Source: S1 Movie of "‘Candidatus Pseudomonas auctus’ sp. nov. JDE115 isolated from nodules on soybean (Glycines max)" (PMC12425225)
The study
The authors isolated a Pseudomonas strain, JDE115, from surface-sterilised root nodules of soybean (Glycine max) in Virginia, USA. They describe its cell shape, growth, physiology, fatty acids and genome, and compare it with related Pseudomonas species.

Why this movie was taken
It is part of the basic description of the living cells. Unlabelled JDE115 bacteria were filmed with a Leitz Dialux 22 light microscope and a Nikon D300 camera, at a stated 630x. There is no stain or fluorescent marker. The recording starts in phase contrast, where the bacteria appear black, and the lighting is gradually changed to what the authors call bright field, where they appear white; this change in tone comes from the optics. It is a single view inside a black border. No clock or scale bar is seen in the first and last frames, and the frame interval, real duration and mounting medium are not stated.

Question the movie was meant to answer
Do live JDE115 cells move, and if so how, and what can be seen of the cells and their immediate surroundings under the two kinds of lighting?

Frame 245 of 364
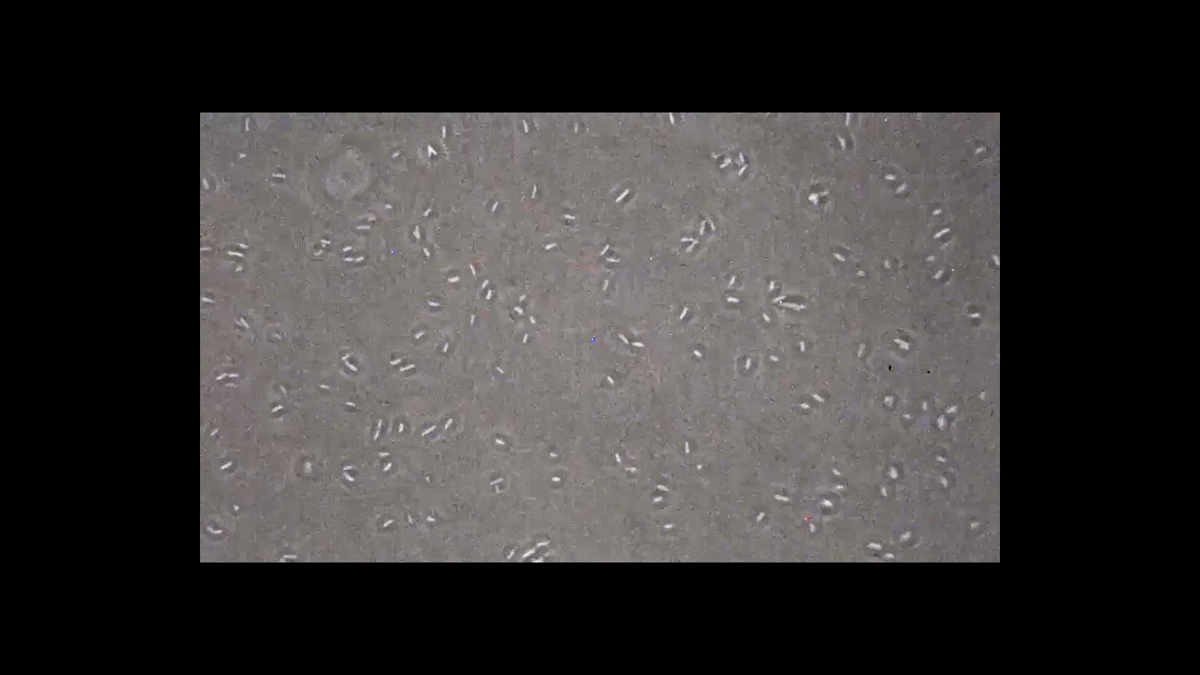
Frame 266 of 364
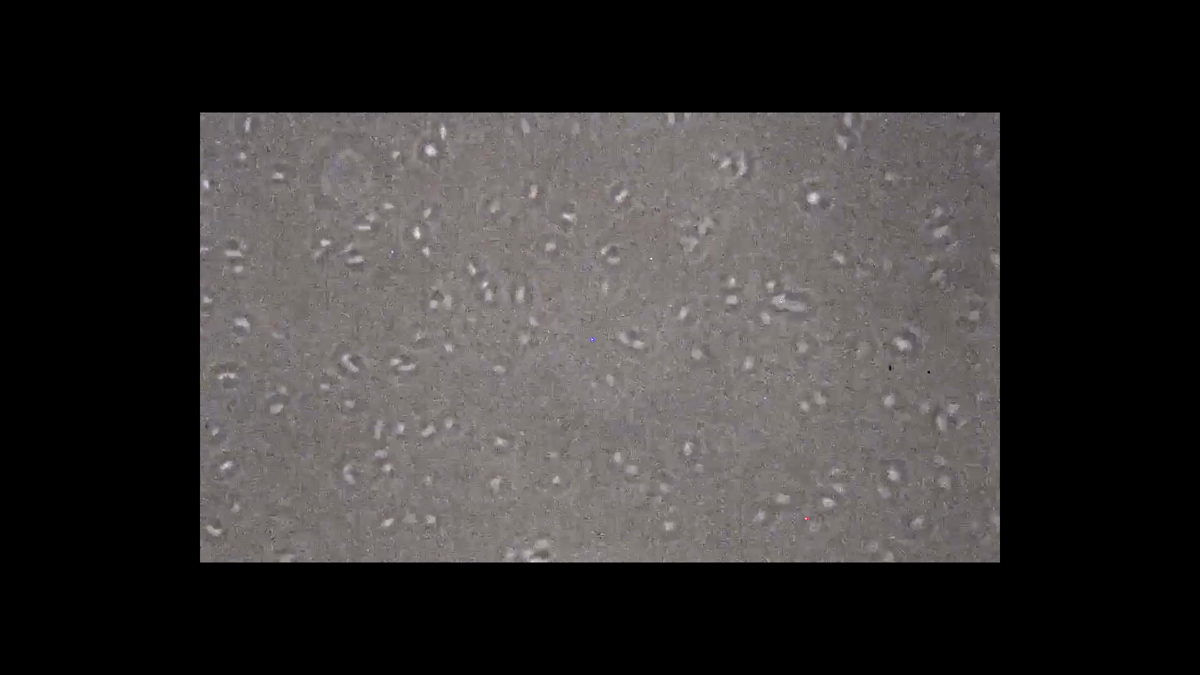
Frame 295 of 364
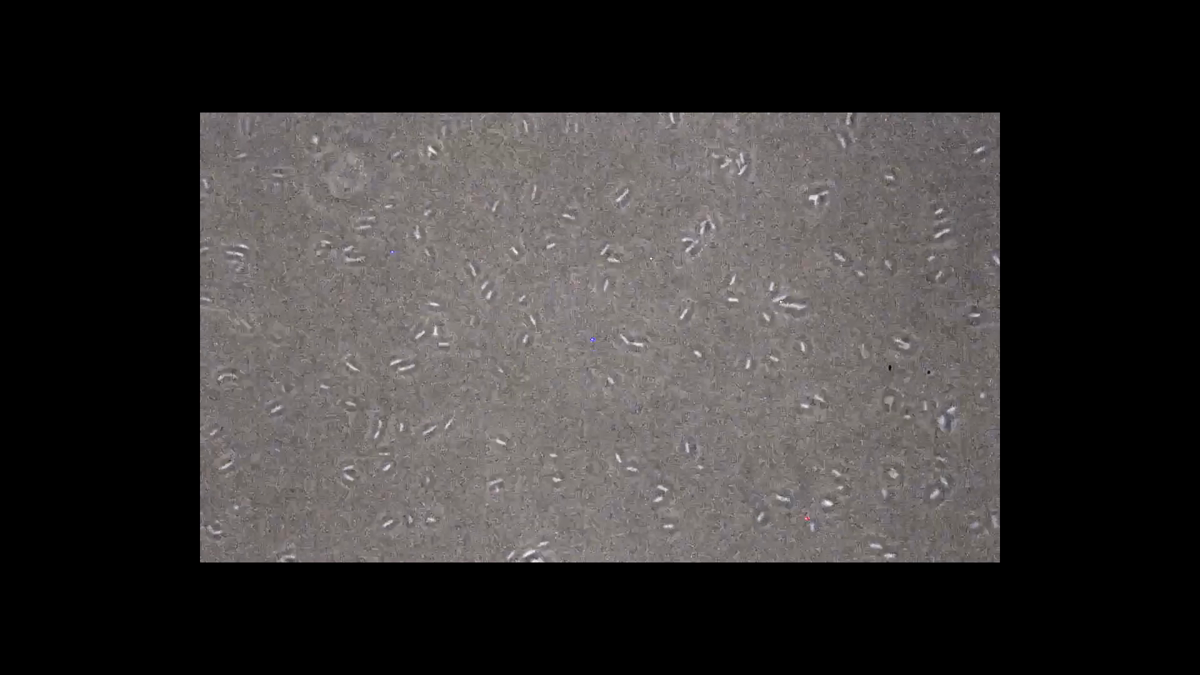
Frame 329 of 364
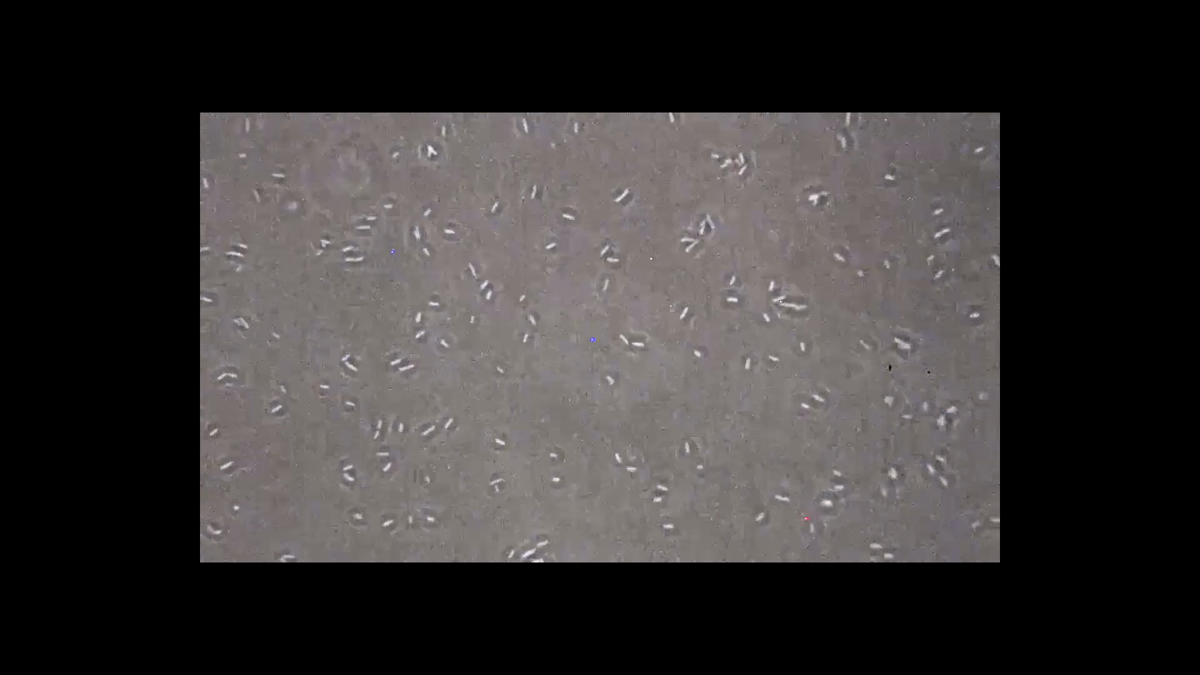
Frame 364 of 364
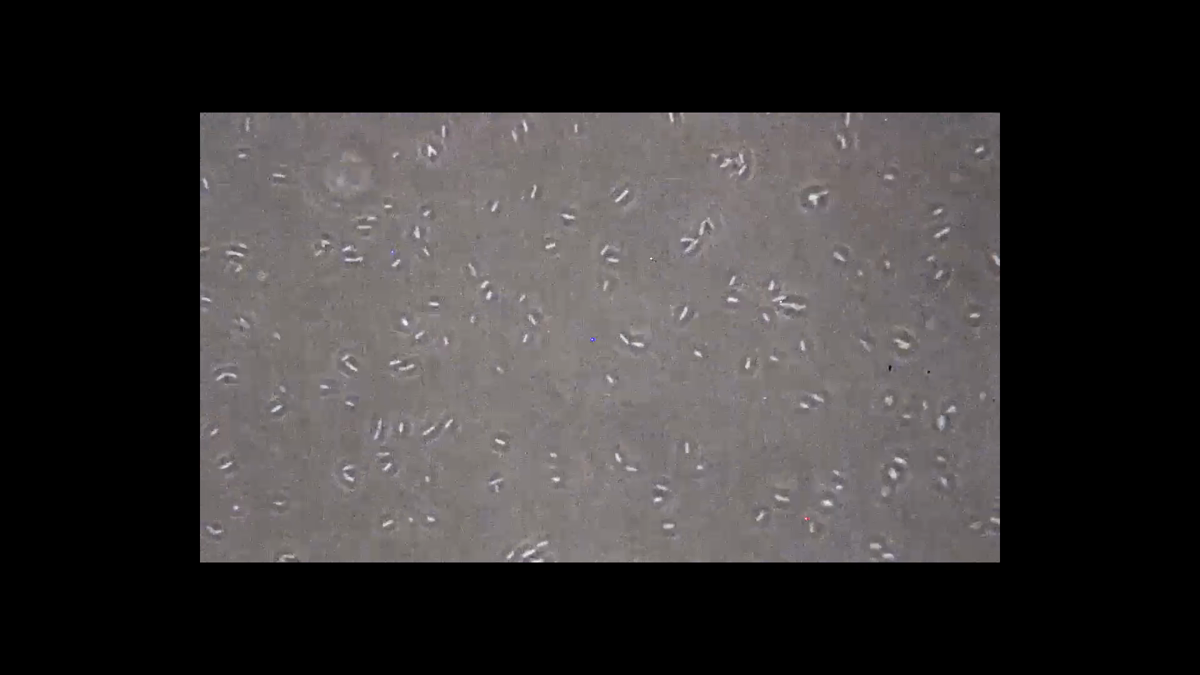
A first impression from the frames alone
Arrival, tethered one-way spinning and stopping in one cell. Seen: a cell slides into view and stays. It turns counterclockwise from about frame 283, for about four turns over 296-355, then holds one angle for the last nine or so frames. It is the clearest candidate for a new attachment in the recording. Known: in P. aeruginosa most flagellum-tethered cells stop rotating before lying down. Inference: this may be an early surface-commitment sequence in a nodule-derived Pseudomonas, although the final pause is too short to show permanent arrest.

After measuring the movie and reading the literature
One arriving bacterium spins, then briefly stops
In one movie, a single soybean-nodule Pseudomonas cell came in at the edge of the view, turned almost five times in one direction about a point off its middle, and then held still for the last ten frames, which is too short to tell a pause from settling on the surface.

What cannot be tested comes first: the movie has no time scale, ends ten frames after the stop, and has no mutants. Whether the stop lasts, and why, stays open.

The event itself is real, in one cell of one movie. At the right border, beside a fixed rod, no second cell is visible in frames 196-255. A bright cell crosses the border at frame 256 and stays. The image is blurred around frames 263-278, so the moment of capture cannot be seen. From frame 283 to 355 the cell turns 1698 degrees counterclockwise on screen, about 4.7 turns, of which about four fall in frames 296-355, as first described. Its centre circles once per turn, so it swings about a point off its middle.

Because the field edge cuts the cell, I simulated it. Rotating clipped rods were recovered in direction and amount. Forty-eight static clipped rods gave at most 189 degrees, although one separate static run slipped by 360. The fixed neighbour nets -30 degrees, and loose cell B wanders both ways. Thermal motion and fitting error do not account for the turning.

Turning does not fade before the stop. In frames 355-364 the angle stays within 24 degrees, about 0.6 of a turn's worth of frames, and the picture is still refreshing. The cell holds on the circle it had been following.

The most likely cause is a swimmer caught near one end by its single polar flagellum (Fig 1; Table 1) and turned by its motor. This is inferred, as no flagellum is visible. On-screen direction need not equal motor direction.

Surface commitment is only one of three comparable readings of the stop. Cell C, elsewhere in the field, turned 744 degrees with no backward step in frames 213-262, stalled near 296-304, turned again, then held for 39 frames. Of three holds in two cells, one ended and two are cut off by the end of the movie. A stall of about the final length can therefore end, although C's centre shifted slightly during it. Rubbing on glass is also expected of polar tethers.

The source paper reports only motility. P. aeruginosa cells tethered by the flagellum are already known to spin, reverse after about a second, and mostly stop and lie down within minutes. What remains new is the strain and one cell seen entering before it spins. Timed recordings that follow stopped cells for minutes would separate pause from commitment.

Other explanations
1) Thermal or flow-driven turning: needs a loose cell turning one way without a motor; B nets -132 and -186 deg with mixed steps, the neighbour is still; <0.03. 2) Focus, compression or edge clipping: clipped simulations return the right direction and amount, static ones do not reach 1698 deg; image refreshes in the hold; <0.03. 3) Tethered earlier outside the field and only shifted in: cannot be tested, as the border hides it; 0.2 (concerns the arrival, compatible with the rest). For the stop: 4) transient motor pause or switching dwell, 0.35: C stalled near 296-304 and resumed in the same direction; but C's centre moved during it, so it may be mechanical. Literature reports swimming pauses, while a review doubts a true motor pause. 5) Rubbing or sticking to glass with the motor still able to turn, 0.35: expected for polar tethers. 6) Surface-commitment arrest, 0.3: known in P. aeruginosa; here the hold is 9-10 frames, the centre stays on the orbit and no lying-down is resolved.

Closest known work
Nearest: PMC6855561 (opened, passages). P. aeruginosa tethered on anti-flagellin glass: over 80% not rotating after 5 min; most remaining spinners stop and attach along the long axis in 5-15 min; FlhF, FimV, cAMP and MotAB involved. Same: spin then stop in a singly flagellated Pseudomonas. Differs: antibody, population counts, minutes, lying down scored, mutants. Left as new: only the strain, and seeing one cell enter the field before spinning. PMC4817248 (opened, passages): tethered P. aeruginosa turn both ways, CCW 1.36 +/- 1.53 s, CW 1.17 +/- 1.22 s; pauses are in swimming tracks. Same: tethered rotation; differs: calibrated time, both directions. PMC13584743 (opened, passages): review; rubbing of polar-tethered cells, doubt about true pauses. PMC9198570 (abstract only): one-way motor with stops in R. sphaeroides, a different flagellum. No JDE115 tethering paper in 7 searches.

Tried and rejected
First crops missed the cell: the field occupies only x 200-1000. Cell C tested as the intended target and rejected: seen turning from frame 213, long before 260. Two field-wide screens failed as counts: 308 and 172 brightness peaks were noise- and halo-prone (47 of 172 'ranges' over 120 deg, many with 20-40 large jumps), so I give no field-wide fraction; the largest |net| in the second screen was 720 deg, below 1698, and that one had 44 jumps. Frozen last frames: rejected. Lying down from brightness: amplitude 54 in the hold against 44-49 before, uninformative. Run-down before stopping: not seen. Rates in hertz: not given, as a duplicate about every tenth frame and no stated interval make them unsafe.

